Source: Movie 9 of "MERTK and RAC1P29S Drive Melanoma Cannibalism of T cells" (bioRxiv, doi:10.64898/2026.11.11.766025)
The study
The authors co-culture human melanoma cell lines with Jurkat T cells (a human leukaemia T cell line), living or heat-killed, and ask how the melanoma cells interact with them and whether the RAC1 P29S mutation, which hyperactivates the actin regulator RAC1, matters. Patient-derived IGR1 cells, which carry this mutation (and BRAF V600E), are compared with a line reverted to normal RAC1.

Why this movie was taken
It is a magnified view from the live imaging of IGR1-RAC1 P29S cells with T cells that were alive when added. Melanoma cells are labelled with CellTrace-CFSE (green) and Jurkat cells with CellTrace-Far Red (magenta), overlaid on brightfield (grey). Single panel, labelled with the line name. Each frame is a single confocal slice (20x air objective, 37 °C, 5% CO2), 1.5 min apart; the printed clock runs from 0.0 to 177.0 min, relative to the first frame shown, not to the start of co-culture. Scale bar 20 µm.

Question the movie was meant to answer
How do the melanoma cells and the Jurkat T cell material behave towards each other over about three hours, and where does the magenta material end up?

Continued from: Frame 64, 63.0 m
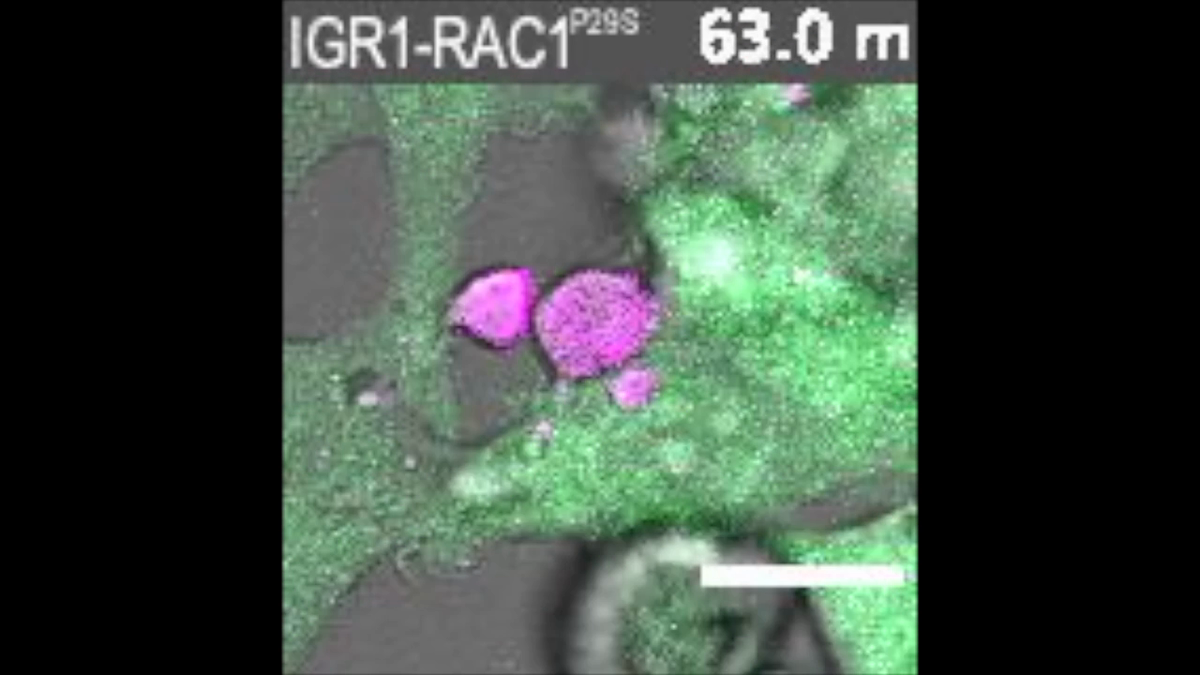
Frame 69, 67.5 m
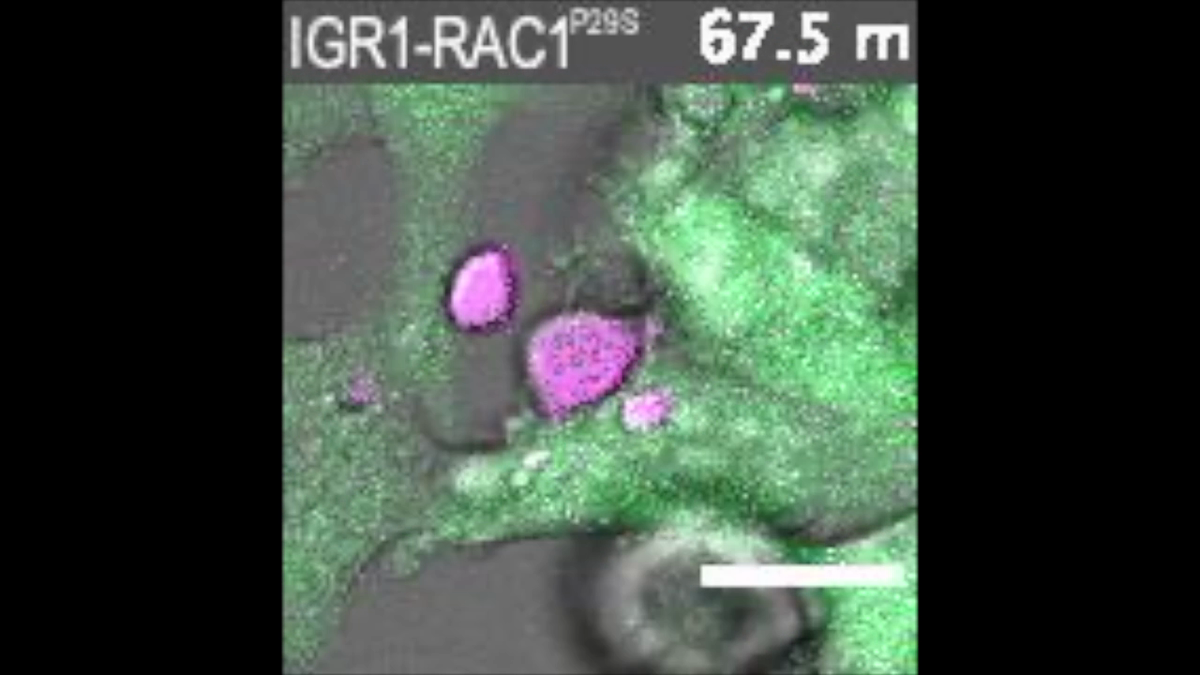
The large melanoma cell draws its first T cell fragment further in and seats the main T cell body more tightly against its edge, but engulfs neither visibly. The fragment moves about 2.5 µm inward and becomes slightly irregular; by 67.5 min a narrow CFSE-labelled strip separates it from the main body. Enclosure is therefore a little more plausible, though a deeper pocket would look the same in one slice.

The main body flattens along this margin from 64.5 min, then shifts about 4 µm into the angle of the melanoma edge, mostly after 64.5 min. It tapers toward the brighter CFSE-labelled region, where fine ruffles fan out at 66 min and a curved fold borders the body at 67.5 min. Adhesion plus RAC1-driven ruffling could be pulling it in, but its own contraction is possible.

The outer T cell body separates again and rounds up. The tiny Far Red speck in the large cell is replaced by refractile granules without clear Far Red, weakening the case for new uptake there.

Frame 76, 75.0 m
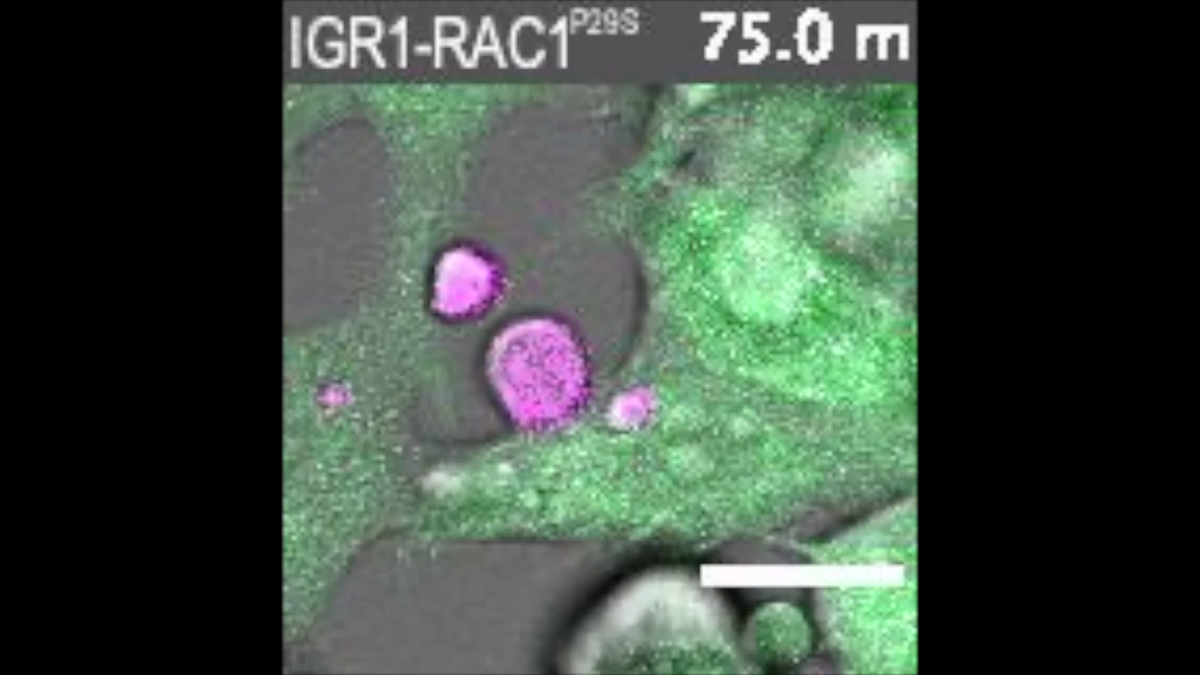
The main T cell body slips out of the melanoma edge instead of being engulfed, so the pull I inferred at 67.5 min did not last. It stays wedged and pointed toward the edge at 69 min, then slides back about 4.5 µm, fastest before 72 min, and rounds up. The large melanoma cell's ruffles give way to a smooth, concave margin, as expected when actomyosin tension replaces protrusion and adhesion is weak.

The first fragment behaves differently. It stays in the CFSE-labelled margin, shifting only about 1.5 µm while the main body leaves, so the melanoma cell holds it more firmly, in a pocket or vacuole. The outer body touches or nearly touches the main body at 69 min, then separates again.

In the second melanoma cell, the small Far Red particle moves about 2.5 µm farther from the gap, by uptake or by surface flow.

The rounded melanoma cell regains CFSE, and a roughly 6 µm CFSE-labelled sphere comes into view beside it, probably a bleb or shed fragment.

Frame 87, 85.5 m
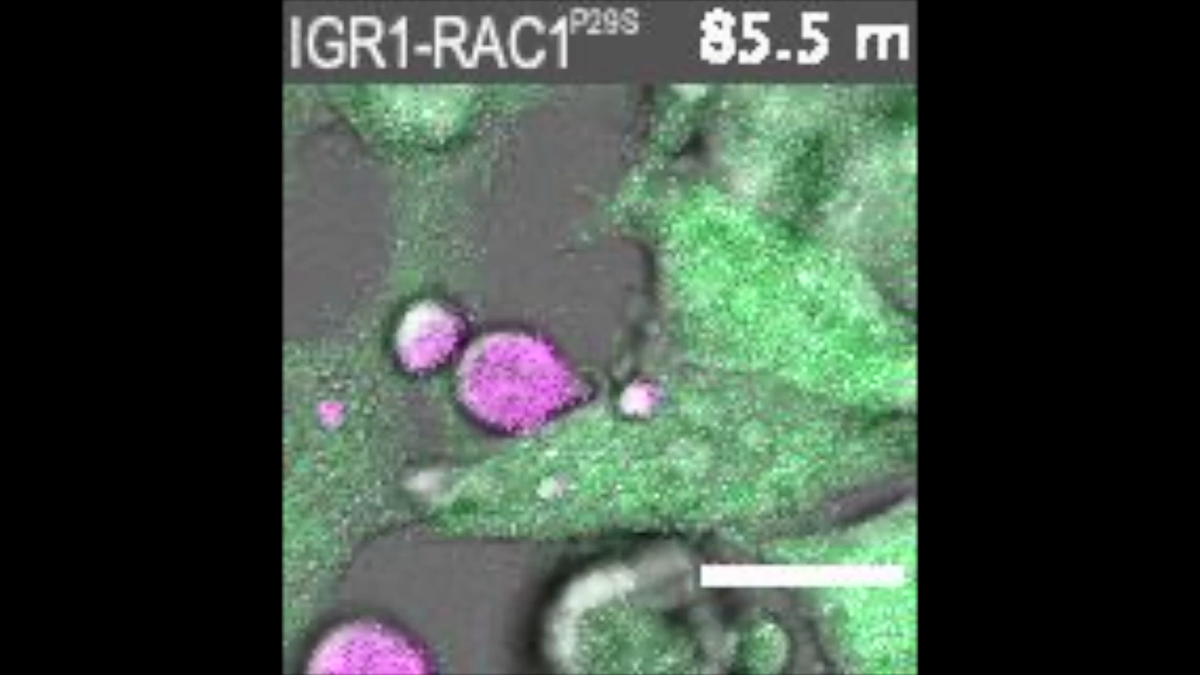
The main T cell body makes its largest shape change so far but is not engulfed. At 82.5 min it stretches from about 11 to 16 µm along the melanoma edge as two lobes joined by a waist, the leading lobe almost reaching the first fragment. It has shortened again by 84 min and by 85.5 min points at the fragment, with a small clear bleb at its tip. A large bleb or a migratory protrusion, either driven by the T cell's own cortex, would reverse this fast. Melanoma membrane pulling on it is less likely because no cup or sheet covers the lobe.

The large melanoma cell probably takes up a small piece meanwhile. At 76.5 min a Far Red speck about 2 µm wide lies just inside its margin beneath the main body, perhaps shed or nibbled from it. The speck moves roughly 4 µm inward by 79.5 min, to where a refractile granule already sat, and then carries only weak Far Red. Carriage on the cell surface remains possible.

The first fragment stays at the margin, becoming more refractile while its Far Red falls by more than half; focus or loss of label could explain this. The outer body moves about 7 µm back onto the second melanoma cell's margin, without a visible cup. A second large, round Far Red body, about 12 µm wide and probably another T cell, enters a neighbouring gap from 79.5 min.

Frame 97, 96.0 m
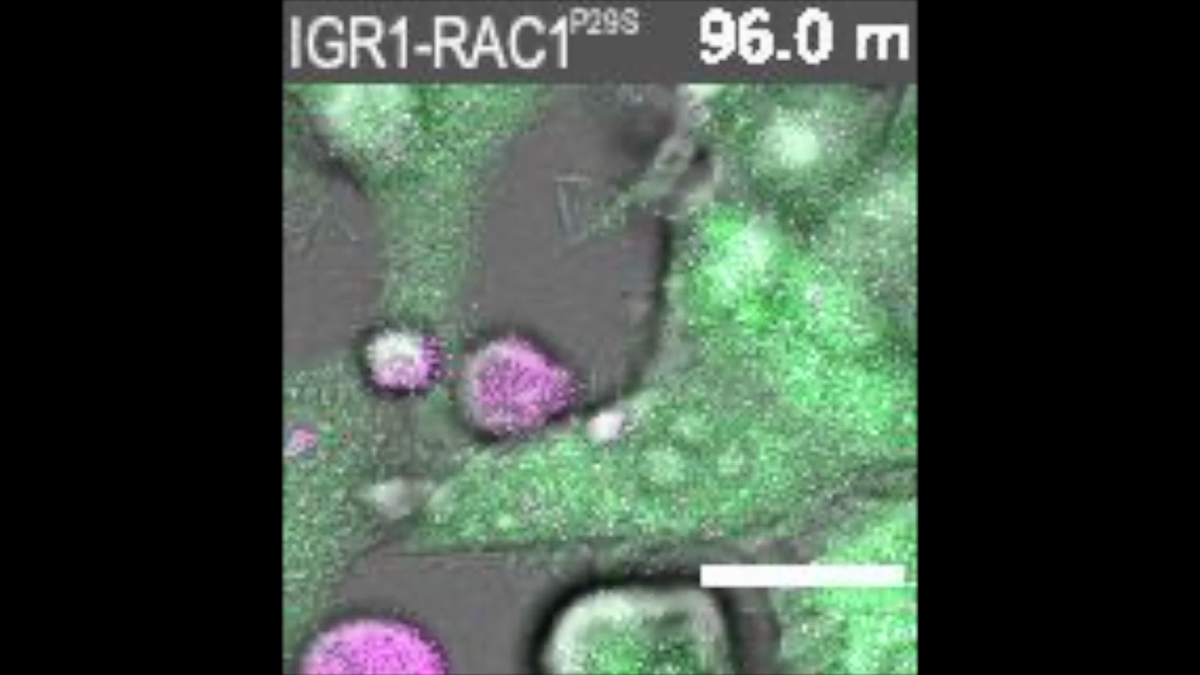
The melanoma cells shift while keeping hold of the small T cell pieces, and the larger T cell bodies stay outside. The large cell's inclusions and far margin move about 2–3 µm away from the gap. Its first fragment moves about 4 µm in a similar direction and stays at the retreating, increasingly smooth edge; the second melanoma cell's particle is displaced similarly. The main body and the T cell in the neighbouring gap show little net movement, so stage drift is unlikely. The fragment is therefore firmly held, but still not clearly enclosed. It also turns into a bright refractile granule whose Far Red is nearly gone by 90 min, returns faintly at 93 and fades again by 96. That flicker favours a shift out of focus, although digestion in a sealed vacuole is conceivable.

The main body touches or nearly touches the fragment at 88.5 min, stretches by 90, rounds by 93 and tapers again by 96. This reversible shape change suggests its own contraction or a passing tether. Its Far Red weakens at 96 min while the neighbouring T cell stays bright; focus change or protein leakage could explain that.

The granule deeper inside the large cell regains Far Red at 88.5–93 min, then fades, favouring focus over dilution. Fine spikes on the gap margin are probably retraction fibres or filopodia.

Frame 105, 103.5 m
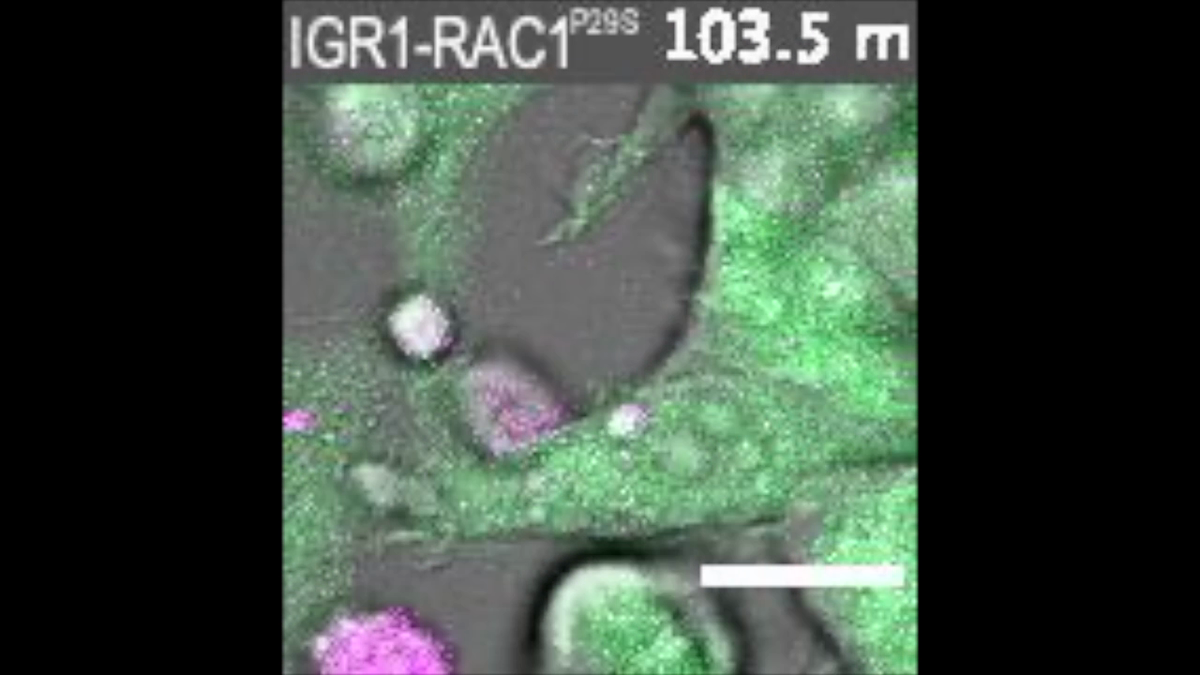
The large melanoma cell and the main T cell body press more closely together, but engulfment is not shown. The body rounds by 99 min, then from 100.5 min flattens and wedges about 2 µm into the margin, becoming angular. By 103.5 min CFSE-labelled cytoplasm borders its base and its side toward the second melanoma cell, while the gap side stays open. Adhesion with actin-driven spreading could make this shallow cup; crowding between the cells could too. Its Far Red recovers at 99 min and then dims, so the earlier dip was probably focus; the new dimming could be focus or leakage.

The first fragment shifts about 2 µm inward. A thin, weakly CFSE-labelled sheet reaches its gap side by 103.5 min, making partial enclosure more plausible.

Elsewhere the large cell's gap margin retracts roughly 4 µm, passing through fine spikes at 99 min, probably retraction fibres, into a smooth arc. A melanoma process with a ruffling tip broadens into the empty gap, so protrusion does not require T cell contact. The outer body moves about 4 µm, unengulfed.

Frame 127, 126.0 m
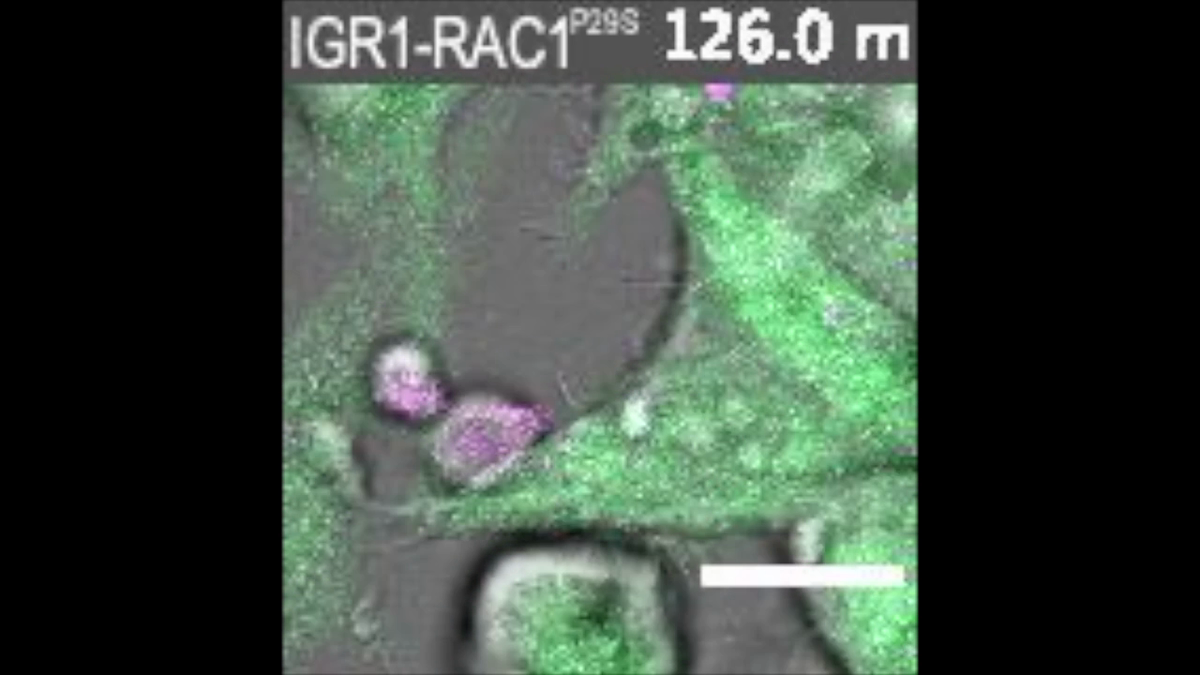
The large melanoma cell tightens, then relaxes, its contact with the main T cell body without engulfing it. From about 112.5 min that body looks pale and flattened against a bright, CFSE-labelled fold at its base, briefly resembling a shallow cup. Its Far Red returns along the melanoma margin at 121.5 min, and by 126 min it is again a tapered body outside the cell. Recovery favours focal drift or partial covering over label leakage or completed engulfment.

The outer T cell body contacts the main body from about 105 min, then swings around it to the gap side and back, covering about 9 µm between 114 and 118.5 min. A tether or sticky surface could keep them together.

The first fragment stays at the large cell's margin as a refractile granule. It shows little Far Red, as it has since about 97 min, but faint label flickers back at 115.5 and 120 min. Slow degradation in a vacuole is conceivable, yet flicker of this kind fits focus better.

The second melanoma cell retracts, opening a space beside the large cell. Across the main gap, the melanoma process broadens, and its bright neighbour narrows into a band. The other T cell turns irregular at 108 min, then leaves view; its fate is unknown.

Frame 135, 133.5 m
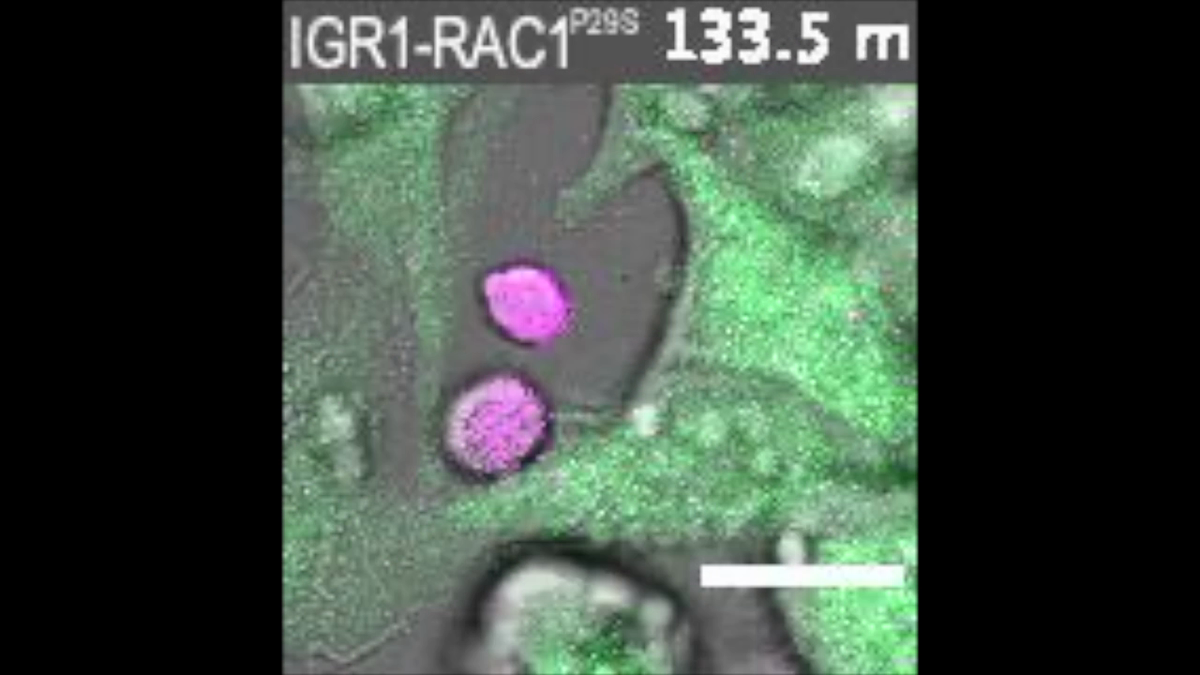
The T cell bodies come loose from each other, and the large melanoma cell again fails to engulf the main one. That body rounds up by 129 min, then looks pale at 132 min, with CFSE signal over its base and a small Far Red bud at the melanoma edge. By 133.5 min it is a strongly Far Red sphere outside the cell, so partial covering or tilting out of focus fits better than uptake or lost label. The outer body separates by swinging around it, then jumps about 10 µm into the open gap between 132 and 133.5 min. If these identities are right, it was only weakly held.

The first fragment remains at the large cell's margin as a refractile granule without clear Far Red. Spikes beside it, and a strand reaching toward the main body at 133.5 min, are probably filopodia, retraction fibres or tethers.

The second melanoma cell respreads: a thin, CFSE-labelled sheet with edge folds covers much of the space it had vacated, as expected of actin-driven lamellipodial protrusion. This growth is not directed at the T cell bodies.

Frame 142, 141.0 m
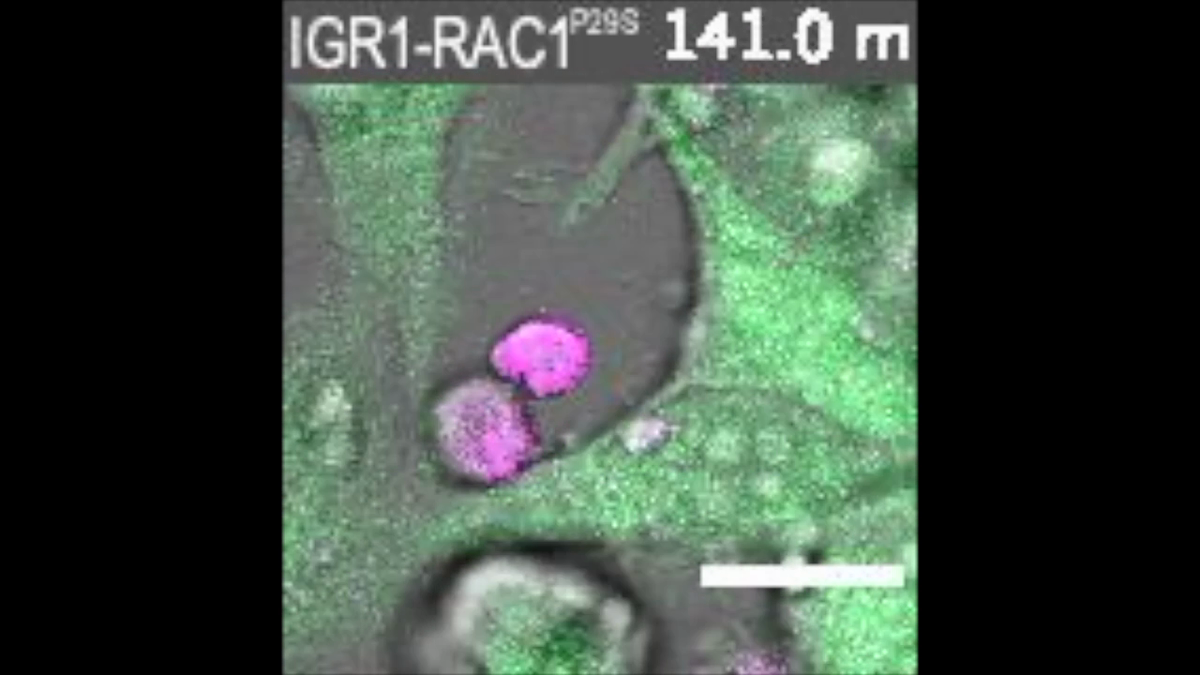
The large melanoma cell still holds its first T cell piece, whose label is returning: weak Far Red reappears on the granule by 139.5–141 min as it elongates slightly. That favours focal drift over the degradation I considered at 126 min, provided this is the same piece, though bound dye could also outlast the proteins it was attached to.

The main T cell body stays outside, against the melanoma edge. Its Far Red dims at 135 min, recovers and by 141 min is concentrated toward the melanoma cell, probably through tilting or uneven focus. The strand that reached toward it is gone by 135 min, and small ruffles along the edge yield to a smooth margin without a cup. The outer body rounds up, then moves about 5 µm back by 141 min, touching or nearly touching the main body with a short taper. A tether or stickiness could explain this repeated return.

Across the gap, the melanoma process thins while curved ruffles flare at its tip, probably retraction with residual actin protrusion. The second melanoma cell's sheet keeps spreading elsewhere, and another Far Red body appears near the rounded melanoma cell.

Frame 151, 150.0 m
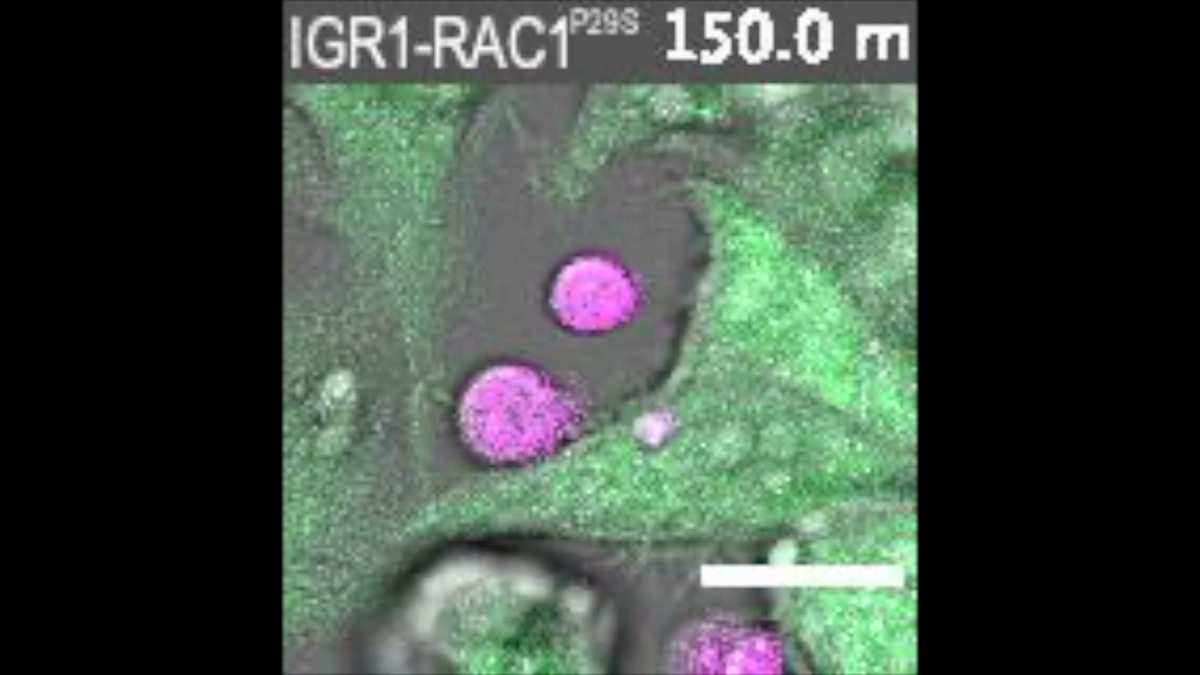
The large melanoma cell keeps its first T cell piece while the larger T cell bodies remain outside and loosely held. That piece rounds into a compact granule by 147 min and shows clear Far Red by 150 min, with CFSE-labelled cytoplasm around it in this slice. The recovery again points to focus rather than lost label, and fits a vacuole or deep pocket, although closure is unproven.

The main body tapers against the melanoma edge at 147 min, then at 148.5 min abruptly stretches to about 13 µm, with one pointed corner at the large cell's edge and another toward the second melanoma cell. By 150 min it is rounder and strongly Far Red, with only a small blurred bud toward the granule. So sudden and brief a change suggests contraction or blebbing of its own cortex between two sticky contacts, rather than capture by either cell. Fine strands and a small ruffle on the large cell's margin at 147 min are largely gone by 150 min, without forming a cup.

The outer body moves about 4.5 µm from the main body by 144 min, nearly touches it again at 147 min, then moves another 5 µm away and rounds up. A weak tether or drift could explain this. Across the gap, the melanoma process curls a ruffle at its tip, then broadens again, so its retraction was temporary.

